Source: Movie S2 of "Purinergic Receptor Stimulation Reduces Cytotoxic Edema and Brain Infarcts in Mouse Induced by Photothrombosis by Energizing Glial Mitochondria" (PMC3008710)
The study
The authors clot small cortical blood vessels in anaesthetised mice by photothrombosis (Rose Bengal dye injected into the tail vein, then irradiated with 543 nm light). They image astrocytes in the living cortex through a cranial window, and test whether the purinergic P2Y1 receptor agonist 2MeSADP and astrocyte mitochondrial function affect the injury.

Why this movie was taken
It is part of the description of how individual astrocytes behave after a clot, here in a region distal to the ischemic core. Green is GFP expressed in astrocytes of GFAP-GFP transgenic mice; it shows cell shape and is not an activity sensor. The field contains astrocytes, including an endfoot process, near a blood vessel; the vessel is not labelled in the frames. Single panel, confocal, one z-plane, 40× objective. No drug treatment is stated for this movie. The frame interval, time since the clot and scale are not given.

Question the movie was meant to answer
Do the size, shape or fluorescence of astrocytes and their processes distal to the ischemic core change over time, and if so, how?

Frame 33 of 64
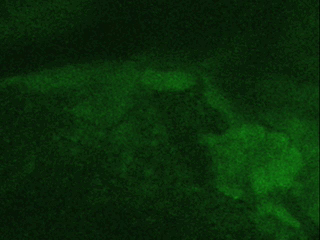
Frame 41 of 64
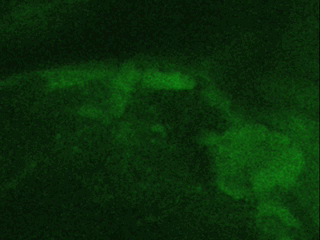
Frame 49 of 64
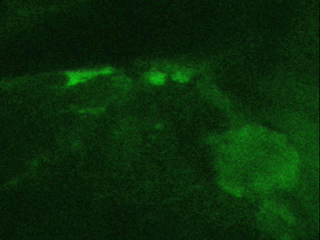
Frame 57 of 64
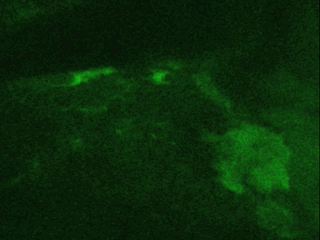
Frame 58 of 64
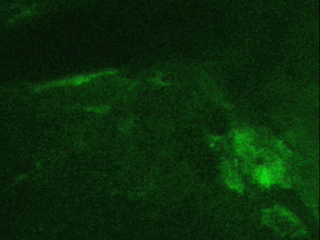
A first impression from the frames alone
The bulb pinches into two lobes and one of them disappears while its neighbour persists. Seen: the bulb becomes uneven, is two rounded lobes by frame 49, and by frame 51 the far lobe is gone except for a faint strand, while the near lobe stays bright. Nothing else in the field jumps at that step. Inference: a swollen tubular process may bead through a membrane-tension (pearling) instability, then lose or drain one bead. This would be focal endfoot loss in an otherwise GFP-retaining cell. A thin remnant slipping out of the plane is the main alternative.

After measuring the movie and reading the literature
Shrinking astrocyte endfoot splits; one piece vanishes
Near a small stroke, one swollen astrocyte endfoot beside a blood vessel was seen to shrink and split in two, and its far piece left the image between two frames, but one optical slice cannot show whether that piece emptied, burst or moved out of view.

What cannot be tested comes first. The movie is a single optical plane with no membrane or leak marker and no stated frame interval, so the fate of the missing lobe is inferred. The event was counted once, in 1 of 2 vessel-edge processes in one movie.

What is seen is clear. A swollen, GFP-filled endfoot lies along an unlabelled vessel. The valley across it falls from 61 to 20 counts above background over frames 47-49, and one object becomes two at frame 49. Between frames 49 and 50 the far lobe loses 68% of its signal while the near-lobe sum changes by 2%. That is over three times the next largest drop at that spot. Nothing nearby shifts by more than 0.4 px in the registration, and the step is not a splice.

Several details differ from the first reading. The lobe is gone at frame 50. The faint strand was already there. The neighbouring steps are not quiet: the left process edge drops at 47->48 and the stalk dims 38% at 48->49. The far region also drifts 4.8 px toward the vessel before it goes, and lobe plus strand together fall only 12% between frames 48 and 51. Those last two measurements count against permanent loss and for movement.

The best account is uneven deflation. From frame 43 the endfoot withdraws from its far end and brightens; the left process shrinks and brightens with it; the near lobe later shrinks to a spiky remnant. The far stub would then empty or thin below detection. The one-step loss, after a brief brightening, fits this less well. Displacement out of plane is the main rival, and local rupture is possible. Pearling is unlikely, because the split comes during deflation and the lobe spacing is about half the physical minimum for such a tube (inference).

Movie S1 repeats it only in part: a perivascular strip breaks up at 30->31, but its sudden blob losses coincide with whole-field jumps.

The paper already says this endfoot swells and then shrinks, and treats GFP loss as cell lysis. The eight figures opened do not follow an endfoot in time. Reversible endfoot swelling is known in living mice (PMC6594042), as is retraction of endfeet from dying cells (PMC8980042). What is left as new is one detail: a shrinking endfoot can split, and one segment can leave the plane in one step. A fast z-stack with a membrane dye would decide whether it is lost.

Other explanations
1. Local displacement of an intact lobe out of the plane, about 25%. FOR: centroid drifts 4.8 px toward the vessel over frames 44-49 and the remaining signal sits higher afterwards; lobe shifts about 8 px sideways at 47-49; lobe-plus-strand box falls only 12% from 48 to 51; cell sharpness drifts (0.77 to 1.36). AGAINST: no neighbour moves at 49->50; no return by 57; absent in the visibly different plane or time at 58 (ROI 499).

2. Local rupture (oncosis) of a detached lobe while its neighbour survives, about 15%. FOR: isolated lobe, one-step loss with near-lobe sum unchanged. AGAINST: no leak or membrane marker, interval unknown, Movie S1 losses fall on discontinuous steps, and the strand ROI is brighter, not darker, by 51.

3. Membrane-tension pearling as cause of the split, about 10% (a mechanism; could accompany any fate). AGAINST: split occurs during deflation; 1 of 2 processes beads; lobe spacing 22-24 px against a minimum near 44 px for a tube about 14 px wide (pi x diameter, established physics; 3D tube shape assumed). FOR: two rounded lobes with a deepening neck.

4. Noise, splice or bleaching, below 3%: change far above noise, no splice at this step. Frames 28 and 58 are discontinuities outside the window.

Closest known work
PMC3008710 (source, opened): nearest. Same movie; reports that the endfoot swells then shrinks and, separately, lysis with loss of GFP. What is left: that the shrinking process splits and one segment leaves the plane in one step.
PMC6594042 (opened, passages): endfoot cross-section in living mice rises 66.7% in spreading depression and approaches baseline in 2-3 min; same reversible endfoot swelling, different trigger, no splitting in passages read.
PMC8980042 (opened, passages): endfoot retraction after single-astrocyte ablation; same retraction from a vessel, but the whole cell dies.
PMC5249218 (opened): imaging methods only.
PMC4825400, PMC8145743 (not opened, seen): clasmatodendrosis, beading or disintegrating astrocyte processes in other diseases.
PMC3634194 (Sword 2013): tried, not available.

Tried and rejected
- Whole-field drift or splice at 49->50: rejected.
- Out-and-back focus sweep over the movie: not supported, frame 64 against frame 1 correlates 0.41 on the vessel side.
- Lobe simply becoming the strand at 49->50: strand does not gain at that step (7610 to 6245), but it gained at 48->49 and 50->51, so some relocation stays open.
- In-plane drainage into the near lobe as main fate: gain of about 500 against loss of about 7800.
- Movie S1 as clean precedent for instant loss: weakened by discontinuities.
- My first statement that several drops as large lie along this edge: narrowed by the tile test, which finds one other non-splice site (a check against).
- Papers describing endfoot segment loss during recovery: none found in 9 title-and-abstract searches.

